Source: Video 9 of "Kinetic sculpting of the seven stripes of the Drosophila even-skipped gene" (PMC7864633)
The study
The authors film transcription of eve in single nuclei of living Drosophila melanogaster embryos during nuclear cycle 14 (nc14), the hour before gastrulation, to ask how bursts of transcription vary over time and space.

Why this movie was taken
It is one of 11 movies that supply the data. The embryo carries a paternal BAC with the eve regulatory DNA, its coding region replaced by 24 MS2 stem loops and the yellow gene. Maternal histone-RFP (red) marks nuclei; maternal MCP-GFP (green) binds the MS2 loops, so a green spot in a nucleus reports nascent reporter transcripts. There is no mutant or treatment. Single panel: maximum projection of 21 confocal planes 0.5 µm apart, 63x objective, one stack every 16.8 s. The field, about 203 by 51 µm, is part of the embryo, long side along the anterior-posterior axis; which end is anterior is not labelled. The printed clock gives minutes in nc14, 0.00 to 50.46. Scale bar 10 µm.

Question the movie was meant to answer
When and where in this field is the eve reporter transcribed during nc14, and how does activity in individual nuclei vary over time?

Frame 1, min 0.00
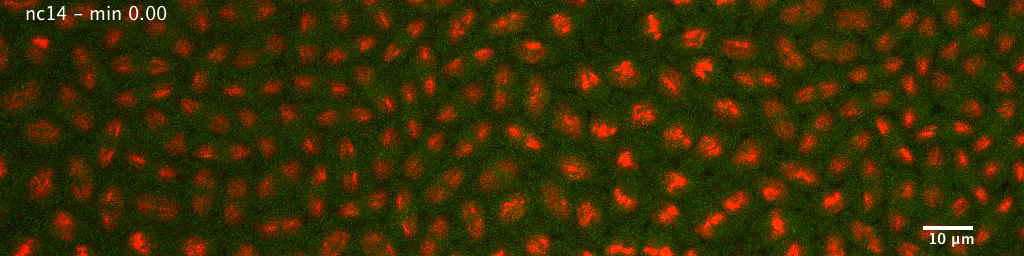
The system is a syncytial blastoderm: thousands of nuclei share one cytoplasm just beneath the egg surface and divide in near synchrony. In wild-type embryos, maternal and gap transcription factors read by separate eve enhancers turn broad eve expression into seven stripes during nc14, while membranes grow down between the nuclei. Here the reporter BAC carries that regulatory DNA. When polymerases load onto it, their nascent RNAs display MS2 loops that gather MCP-GFP into a spot, whose brightness roughly tracks the number of polymerases engaged. The experiment asks which nuclei fire, when, and whether their output comes in bursts.

At clock zero the embryo is still finishing the thirteenth division. Nuclei around the middle of the field, slightly toward the scale-bar side, hold compact, irregular histone-RFP masses within a fainter halo, as in prometaphase or metaphase. Elongated figures with paired chromatin bars flank them, suggesting anaphase, and toward both ends smaller, closer bodies look like separated daughters. This gradient fits a mitotic wave reaching the middle last, as waves from the two poles commonly do. MCP-GFP is diffuse, with no clear spots, as expected because condensed chromosomes shut down transcription and nascent transcripts are lost in mitosis. The reporter is effectively reset.

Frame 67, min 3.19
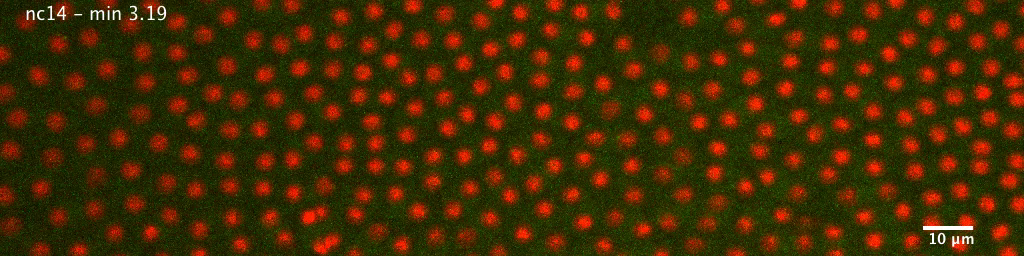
The embryo completes its thirteenth division and rebuilds interphase nuclei. The condensed chromosomes of the middle nuclei separate within the first half minute or so. The resulting slender, paired telophase bodies round up between about one and two minutes, later in the middle than toward the ends, which supports the earlier reading of a wave reaching the middle last. By 3.19 the daughters are round, more numerous and more evenly spaced, probably pushed apart by their microtubule asters. They have also swollen since minute 2, as expected when chromatin decondenses and new envelopes import protein. Histone-RFP remains fainter in some nuclei, perhaps because they are less compact or started later, and a few near one long edge still touch.

MCP-GFP shows no convincing, persistent spot in any nucleus. The reporter is therefore still silent or below detection: the genome probably has to reopen, factors re-enter, and polymerases transcribe enough MS2 loops before a locus becomes visible.

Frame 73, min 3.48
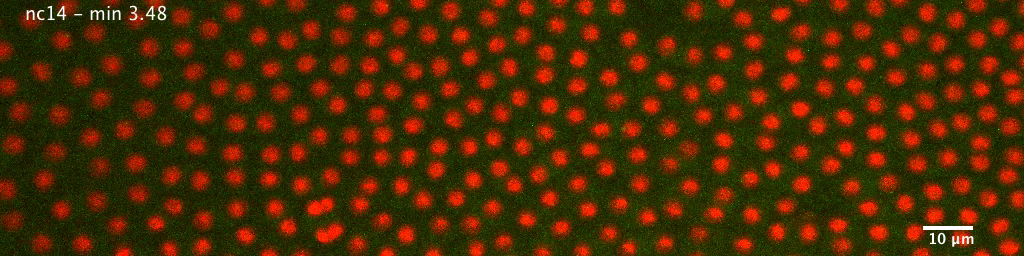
The embryo remains in early interphase, and this 17-second step brings no detectable reporter transcription: MCP-GFP is still diffuse, and the few bright specks do not stand out from noise. Polymerases may already be starting on some reporter loci, but too few labelled RNAs have accumulated to show.

The nuclei mostly keep their neighbours. Around the faulty-looking pair near one long edge, they shift together by about 1–2 µm, so the shared cortical cytoplasm is probably still flowing or relaxing after division, although whole-embryo drift could look the same. Several nuclei that were faint in histone-RFP now nearly match their neighbours. They may be importing histone, or rising into the imaged layer, an alternative to the earlier compaction explanation.

The touching pair stays compact and bright while its neighbours are round and diffuse, and a second such pair lies beside it. They may be delayed or incompletely separated sisters; in other embryos, such defective nuclei often sink from the cortex.

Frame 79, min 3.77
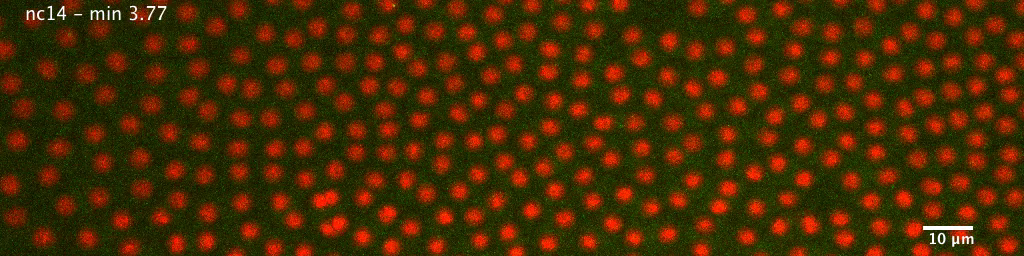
The embryo is still in early interphase, but a first reporter locus may be switching on: one nucleus at a long edge, near the middle, holds a sharp MCP-GFP dot at its rim, where only a faint hint was present 17 seconds earlier. It is the brightest speck in the field, although one clear frame cannot yet exclude noise. Everywhere else MCP-GFP stays diffuse, so after almost four minutes the other loci have either not fired or carry too few labelled RNAs to be seen.

The nuclei keep their neighbours while shifting together by about 1 µm toward one long edge. Those at the middle and far from the scale bar also slide slightly along the axis, whereas those near the scale bar barely do. This unevenness argues against simple whole-embryo drift alone and favours residual cortical flow or relaxation.

Many nuclei around the abnormal pairs look dimmer in histone-RFP, and some slightly broader, consistent with chromatin still loosening. One neighbour brightens instead, so small depth shifts probably contribute. Both touching pairs stay bright and compact, with their two lobes unseparated, which fits delayed or incompletely separated sisters, but neither has visibly sunk from the cortex.

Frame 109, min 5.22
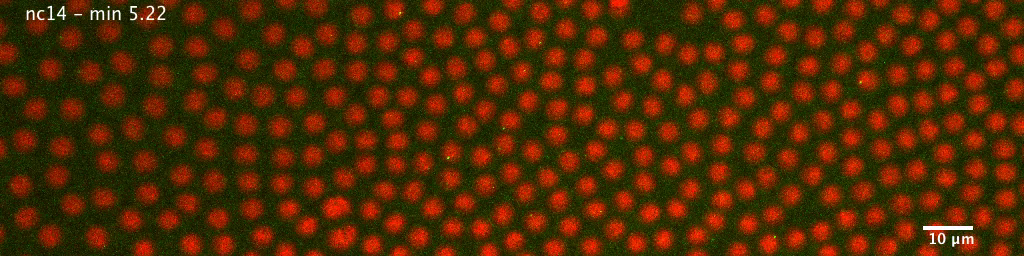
The first reporter loci become clearly detectable. By 5.22 about a dozen nuclei hold an MCP-GFP dot, a few of them sharp, mostly scattered around the middle, with one toward the scale-bar side that is already visible at 4.93. The long-edge dot first seen at 3.77 is still there, carried along with its nucleus. That persistence makes noise unlikely: polymerases are probably loading there and have made enough MS2 loops to detect. Most nuclei remain dark, as expected if loci activate one by one, and too few are on to define stripes.

Nuclei also widen while histone-RFP becomes dimmer and more even, consistent with import and decondensation spreading the chromatin.

Nuclei near the scale bar slide about 6 µm toward the middle, while those at the far end move only about 1–2 µm toward it. This convergence supports cortical flow after mitosis over rigid drift. One abnormal pair now looks like a single large mass, perhaps fused or overlapping sisters.

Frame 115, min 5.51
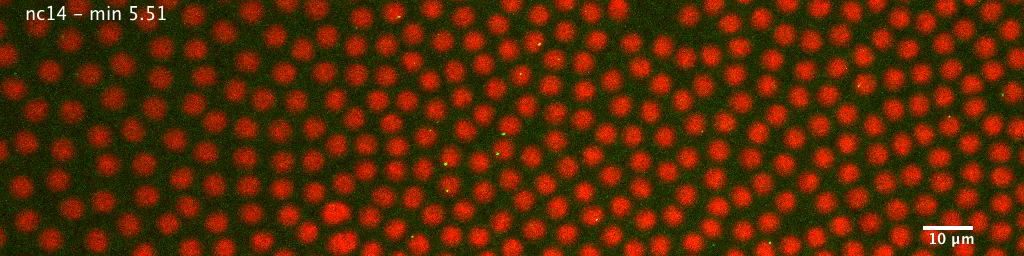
More reporter loci are switching on. Most MCP-GFP dots from 5.22 persist, including those near the middle and one toward the scale-bar side, so polymerases probably keep loading there. Several nuclei dark 17 seconds ago now hold a dot. Because a polymerase typically needs roughly half a minute to cross 24 MS2 loops, these loci probably began initiating before this interval. The asynchrony fits each locus activating by chance.

The dots are densest in a loose group around the middle, with a few scattered toward the scale-bar end and none clear at the far end. Middle nuclei left mitosis last, so elapsed time alone does not explain this bias; local activators may favour them, although poorer detection at the far end could contribute. It is too sparse to call a stripe.

The nuclei still slide up to about 1 µm toward one long edge, least at the far end, consistent with residual cortical flow. The large abnormal mass remains at the cortex.

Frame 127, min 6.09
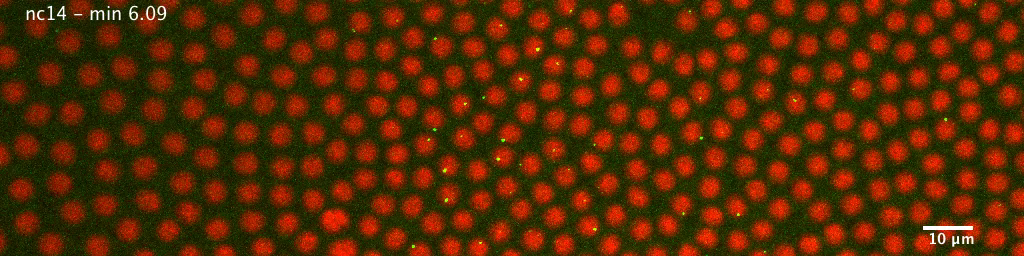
The embryo is recruiting more reporter loci, and those already active are loading more polymerases. Roughly twice as many nuclei now hold an MCP-GFP dot. Several dots in the middle group have brightened through both 17-second steps, probably because new polymerases start before the first ones finish, so nascent RNAs pile up on the gene. Two middle nuclei gain dots that are faint at first and clear by 6.09, as expected when successive MS2 loops emerge.

Output differs between nuclei: a dot toward the scale-bar end stays faint while others grow, and one near that end vanishes after a single frame, either noise or a very short event. Some dots lie at or just beyond the histone-RFP disc, so those loci probably occupy the nuclear periphery, where little chromatin contributes signal.

Activity remains densest around the middle, spreading toward the scale-bar end, with nothing convincing at the far end. That strengthens the regional bias, but no stripe is resolved. Nuclei still slide about 1 µm.

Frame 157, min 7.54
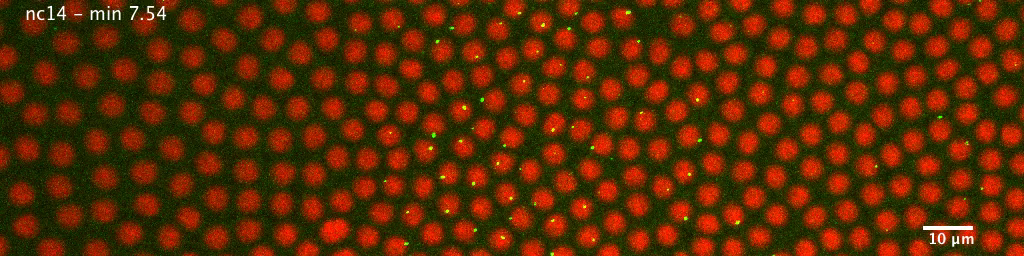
Reporter activation spreads to more nuclei, and individual loci now clearly differ in output. The active group stays centred on the middle and gains members toward the far end, where a dark nucleus at its border lights up around 6.96 and strengthens, and a neighbour shows a faint peripheral dot by 7.25–7.54. Beyond that border the far end remains silent. The roughly sharp limit suggests that nuclei there lack activators or are repressed, although weaker detection is still possible. Toward the scale-bar end, activity remains scattered, so no stripe is resolved.

Some loci hold a strong MCP-GFP dot in every frame, implying continual reloading. One brightens abruptly at 6.38, then weakens from about 6.96, and another peaks near 7.25. The polymerase load probably falls as initiation slackens and earlier transcripts are released, as in bursting, but one dip cannot establish bursts.

Nuclei around the middle slide up to about 2 µm, so the cortical flow persists. The abnormal mass stays at the cortex without a detectable spot.

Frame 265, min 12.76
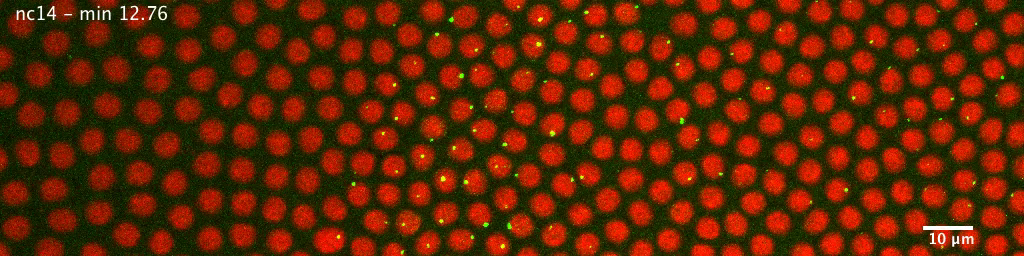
The loci now switch on and off over minutes, the first good evidence here for bursting. At the active group's far-end border, one nucleus loses its MCP-GFP dot by 9.28, stays dark through 11.02, then regains it faintly at 11.89 and clearly at 12.76, so initiation probably stopped long enough for engaged polymerases to finish, then resumed. A neighbour strengthens around 8.41, fades by 11.02 and is dark afterward.

Nearby nuclei fire later: one by 10.15, others at 11.02–11.89. They stay in place, so the active domain advances by recruitment rather than cortical flow, perhaps as local activators accumulate. The far end remains silent. More nuclei toward the scale-bar end now hold mostly faint dots, so activation is broadening there too, but bright dots concentrate in the middle-to-far-side group. This may foreshadow a stripe, though no gap between stripes is resolved.

Nuclei continue swelling slightly, consistent with import. The abnormal mass joins in at the border: it gains a dot at 11.60 that is strong by about 12.2 and still bright at 12.76, so its reporter works, although it starts later than loci deeper in the group.

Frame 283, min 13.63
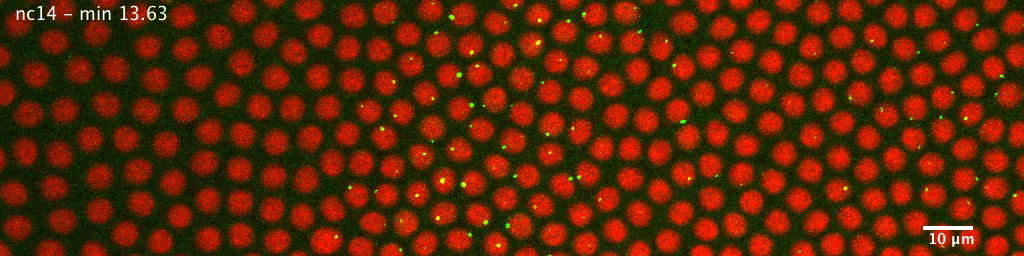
The eve reporter keeps the same regional pattern over these 50 seconds, while individual loci change their output. Two strong neighbours in the middle group keep bright MCP-GFP dots in every frame, so polymerases are probably still loading steadily. Another bright locus in that group dims within 17 seconds and stays weak, consistent with initiation slackening as engaged polymerases finish; movement in depth matters less because the projection spans many planes.

The large abnormal nucleus keeps its dot through all four time points, now about two minutes after it began. Its reporter can evidently sustain firing despite abnormal division. The re-firing border nucleus also stays active, and its neighbour that had faded around 11 minutes regains a faint dot only at 13.63, still unconfirmed.

Beyond that border the far end remains silent: a faint speck there is far dimmer than the reporter dots, was already present in the first few minutes and drifts relative to the nuclei, so it is probably not a locus. A sparse patch separates the middle group from the weaker scale-bar-side activity, perhaps an early interstripe, though active nuclei still bridge it along one long edge.

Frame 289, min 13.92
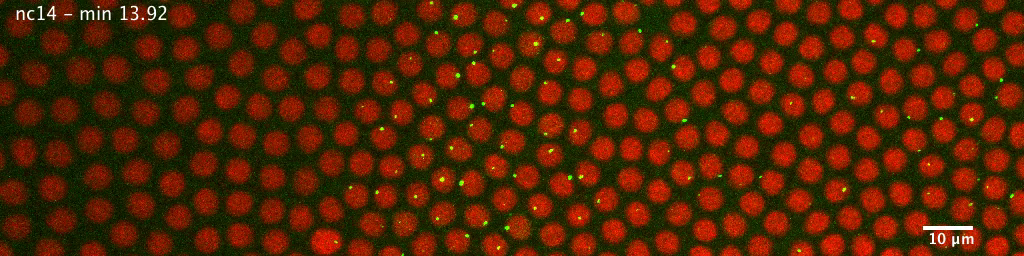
The far-end border of the active group firms up as one locus there ramps up. The neighbour of the re-firing border nucleus, whose faint MCP-GFP dot was unconfirmed at 13.63, now holds a compact, much stronger one at the same place on its edge. That is where it carried a dot until about 11.3, so this is a second round of firing after roughly two dark minutes, and the quick rise suggests several polymerases are entering the MS2 loops close together. The first re-firing nucleus stays bright nearby. Another border nucleus, toward one long edge, keeps a dot that remains faint, so similarly placed neighbours still differ in output. Strong loci deeper in the group persist, and the nuclei just beyond the border stay dark.

The nuclei hardly move here, so the earlier cortical flow has subsided locally, and the border is being shaped by loci switching on. Histone-RFP dims across many nuclei at once, most at the far end; within 17 seconds that is more likely a focus or illumination change than chromatin loosening.

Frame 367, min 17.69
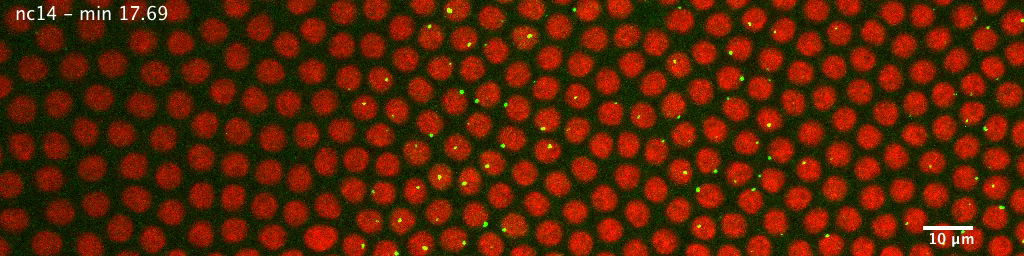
The embryo is beginning to resolve its broad reporter activity into separate domains, through losses as well as gains. Just past the middle group, several nuclei let faint or moderate MCP-GFP dots go out one after another between about 15 and 17 minutes. Their neighbours farther toward the scale-bar end meanwhile light up: one appears faintly at 15.08, peaks near 16.24, then weakens, and the nucleus beside it follows at 16.24–16.82. This strengthens the early-interstripe reading and shows a second cluster forming; a third, looser cluster lies at the scale-bar edge. Their spacing, roughly 50 µm, is plausible for eve stripes. Local repressors probably silence the gaps while activators sustain the clusters, though random bursting could mimic part of this.

Within the new cluster, one strong locus slowly declines after about 15 minutes, and another fades nearly out by 16.82 and is clearer again at 17.69, as intermittent initiation would produce. The far end stays silent. Nuclei barely move, so migration does not explain the clustering.

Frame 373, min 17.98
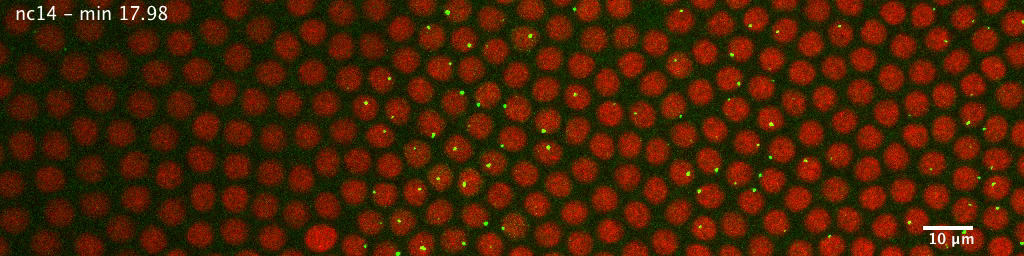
The interstripe between the middle group and the second cluster keeps emptying, one locus at a time. At its border with the second cluster, one nucleus goes from a clear peripheral MCP-GFP dot to a barely detectable one. Farther into the gap, another nucleus dims, and a third loses a faint signal. Two active nuclei nearby keep their dots, as does a strong locus at the middle group's edge, so the general histone-RFP dimming, probably focus or illumination, does not easily explain these losses.

An abrupt drop within 17 seconds suggests that few polymerases remained on the gene and several released their transcripts nearly together. Local repression may be blocking new initiation, but an ordinary pause between bursts would look the same until the loci are seen to stay dark.

Elsewhere, the clusters keep most of their dots and the far end stays silent. Nuclei shift only slightly, so the gap is forming through changes in transcription.

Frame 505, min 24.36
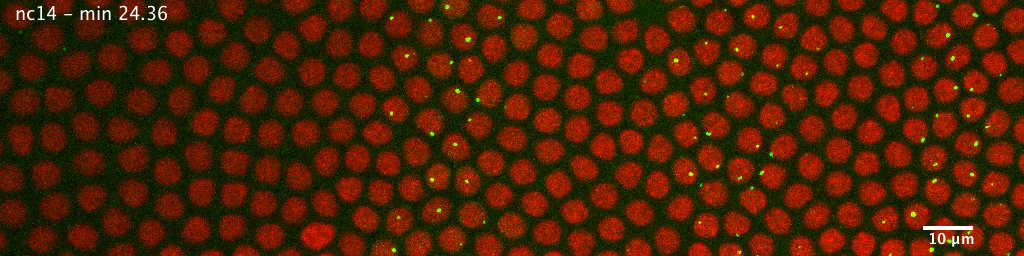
The broad reporter activity has sharpened into three bands, mainly through loss in the middle group and recruitment at the scale-bar edge. The middle group narrows from roughly 42 to 21 µm while its nuclei barely move. Its re-firing border nucleus weakens around 20 min and then goes dark, and strong loci facing the second cluster fade by about 22 min. Most of that gap stays dark through 24.36, so lasting repression or loss of activation now explains it better than ordinary pauses; local gap repressors are plausible but unlabelled here. Loci remaining in the band stay bright.

At the scale-bar edge, previously dark nuclei gain MCP-GFP dots from 18.85 to 21.17, and many then brighten, so this cluster probably strengthens through both more active nuclei and higher polymerase loading. Bursting continues inside it: one locus appears at 18.85, peaks near 20 and is dark by 23.20, while a nearby border nucleus ramps up only after 22.

The far end stays silent.

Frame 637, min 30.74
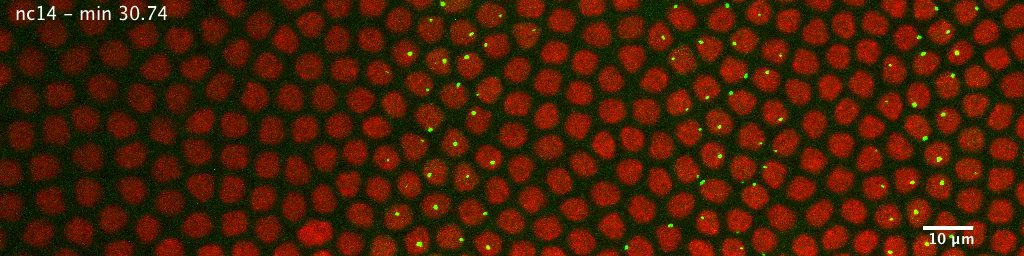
The two bands nearest the scale bar are moving toward the far end by switching nuclei on at one edge and off at the other. In the outermost band, one inner-edge nucleus gains a faint MCP-GFP dot at 26.39 that is strong by 29.58, then weakens. A neighbour fires from about 27.55 but is dark at 30.74, while a nucleus farther along that edge starts at 29.58 and strengthens. Several nuclei on the outer side lose their dots. This active domain shifts by roughly 5 µm, about one nucleus. The second band shifts about 3 µm the same way: two nuclei facing the middle band fire strongly from about 28, while several facing the scale bar go dark. The nuclei barely move, so changing regulatory inputs probably explain both shifts. In other embryos, eve stripe borders move anteriorly across nuclei [PMC1794437], which would tentatively make the far end anterior.

Bursting persists at the second band's edge: one strong locus dims from 26.39, is dark at 28.42–29.58, then refires in the same place, while its neighbour weakens and rebounds.

The middle band holds its width, and the gap cores and far end remain largely dark.

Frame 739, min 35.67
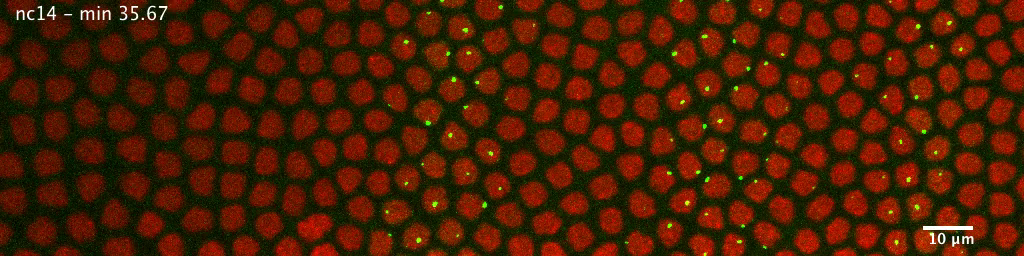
The middle and second reporter bands are now being maintained more than redrawn: their positions hold for five minutes while individual loci keep changing output, so a steady band is built from unsteady nuclei. Along the second band's border facing the scale-bar end, one nucleus's weak MCP-GFP dot is undetectable at 32.19, returns at 33.06, peaks near 33.93 and is faint by 35.67. Its neighbour brightens over the same minutes but stays strong until 34.80, while the next nucleus weakens as they rise. This out-of-step behaviour favours locus-by-locus bursts of initiation over a shared input or a focus change. Border enhancers probably receive enough activator to fire, but only intermittently.

In the adjacent gap, one nucleus shows a weak dot at 32.19–33.06 and two others faint ones only at 35.67, so repression there seems leaky, though the last two are unconfirmed. Farther along, the scale-bar band still shifts inward, by about 2–3 µm, chiefly through loss: several outer-edge loci, two of them strong, go dark by about 34. Its inner edge turns over, one nucleus going dark by 33.6 while another flickers near 33 and fires steadily from 34.5. The far end stays silent.

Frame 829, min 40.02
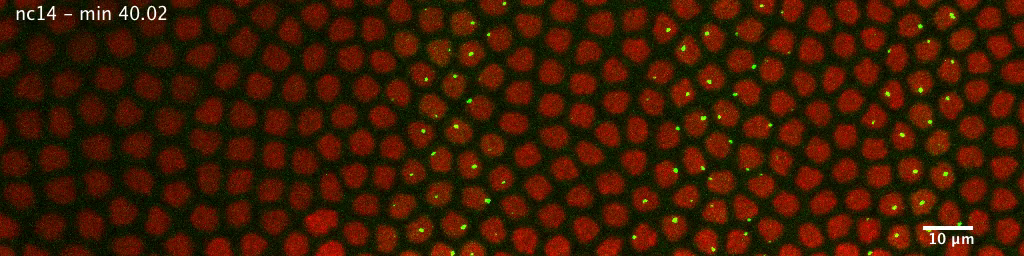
The second band is now recruiting nuclei on its border facing the middle band, and they fire in turns. One nucleus, dark until 36.25, holds a strong MCP-GFP dot at 37.12, weakens by 38.57 and is dark at 40.02. That pulse is about as long as a polymerase's transit through the reporter (a few minutes in other embryos), so a short volley of initiation could explain it. The adjacent nucleus has a faint dot at first, goes dark at 37.12–37.70, returns at 38.57 and is strong by 40.02. Opposite trends side by side argue for locus-by-locus bursting. A third nucleus shows only a faint dot for about a minute around 38.3.

The gain lies toward the far end, matching the scale-bar band's shift. On the opposite border the loss is small: the two nuclei that were faint at 35.67 go dark by about 37.7, while another there strengthens, so the band moves only about 1 µm.

Several middle-band nuclei also carry more diffuse MCP-GFP than gap nuclei, probably bound to released reporter RNA awaiting export. One far-end border nucleus there fades almost out by 39.15; beyond it, the far end stays silent.

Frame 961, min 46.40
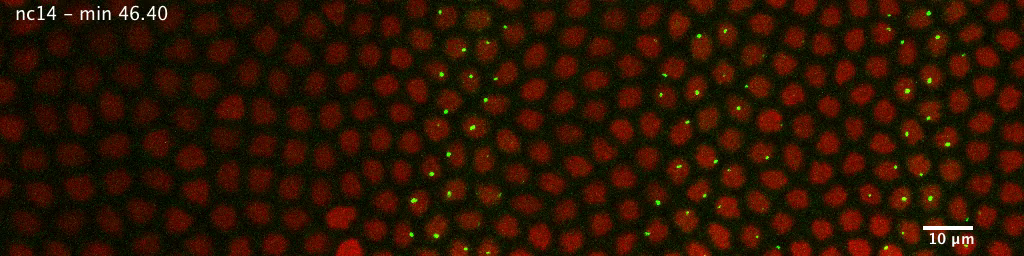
The second band is losing more activity on its border facing the scale-bar end, now including strong loci. One nucleus there goes from strong to barely visible by 42.05, is dark by 43.21 and returns only faintly. A neighbour builds from faint to strong by 44.08–44.66, then is dark at 46.40. Two others fade over the last two minutes, while the locus between them stays strong. Weakening activation or encroaching repression probably makes bursts rarer there, though the latest losses could be pauses.

The middle band also shifts relative to its nuclei, by about 2 µm: a far-end border nucleus ramps up by 44.08 and stays strong, while one facing the second band weakens at the end.

Meanwhile nuclei slide about 2–4 µm toward the scale-bar end, mostly after 42 min and more near the abnormal mass. Bands therefore hold position partly by switching nuclei as the tissue moves under them. If the far end is anterior, this matches other embryos, where nuclei there flow toward mid-embryo while stripes shift anteriorly across them [PMC1794437]. Nuclei look narrower in cross-section, consistent with late-nc14 elongation or a depth shift.

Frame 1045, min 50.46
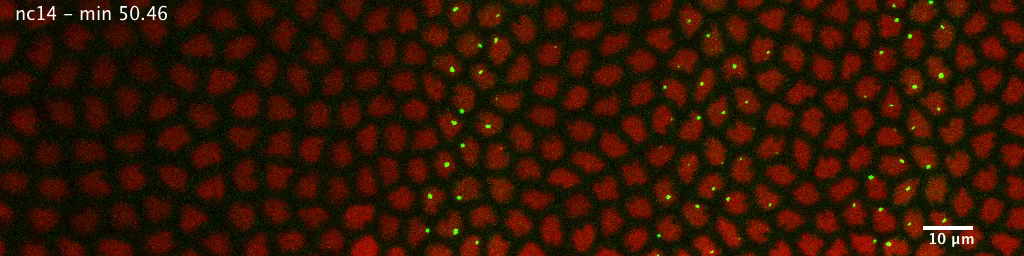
The embryo enters late nc14 with three narrow reporter bands, while its nuclei change shape. The middle band is only two to three nuclei wide, and most of its loci stay bright. It now moves about 2 µm toward the scale-bar end, largely with its nuclei, so it rides the tissue more than it did before. On its border facing the second band, a few faint loci go dark by the end, which could be pauses.

The other two bands do not ride along. The scale-bar band keeps recruiting on its inner edge, where several nuclei light up and one faint locus strengthens through 49.59, while a strong outer locus fades out; the band moves about 3 µm against its nuclei's drift. The second band, whose loci vary in output, stays nearly in place as its nuclei slide past. The far end remains silent.

Across the field, initially rounded nuclei become angular and indented, visibly from about 47 min and increasingly to the end, even where eve is off, so this is unrelated to reporter firing. In other embryos, late-cellularization envelopes grow and wrinkle under microtubule forces, a probable cause here. Nuclei do not keep narrowing, which weakens my elongation reading. They slide about 1–3.5 µm, most near the abnormal mass, consistent with tissue flow approaching gastrulation.

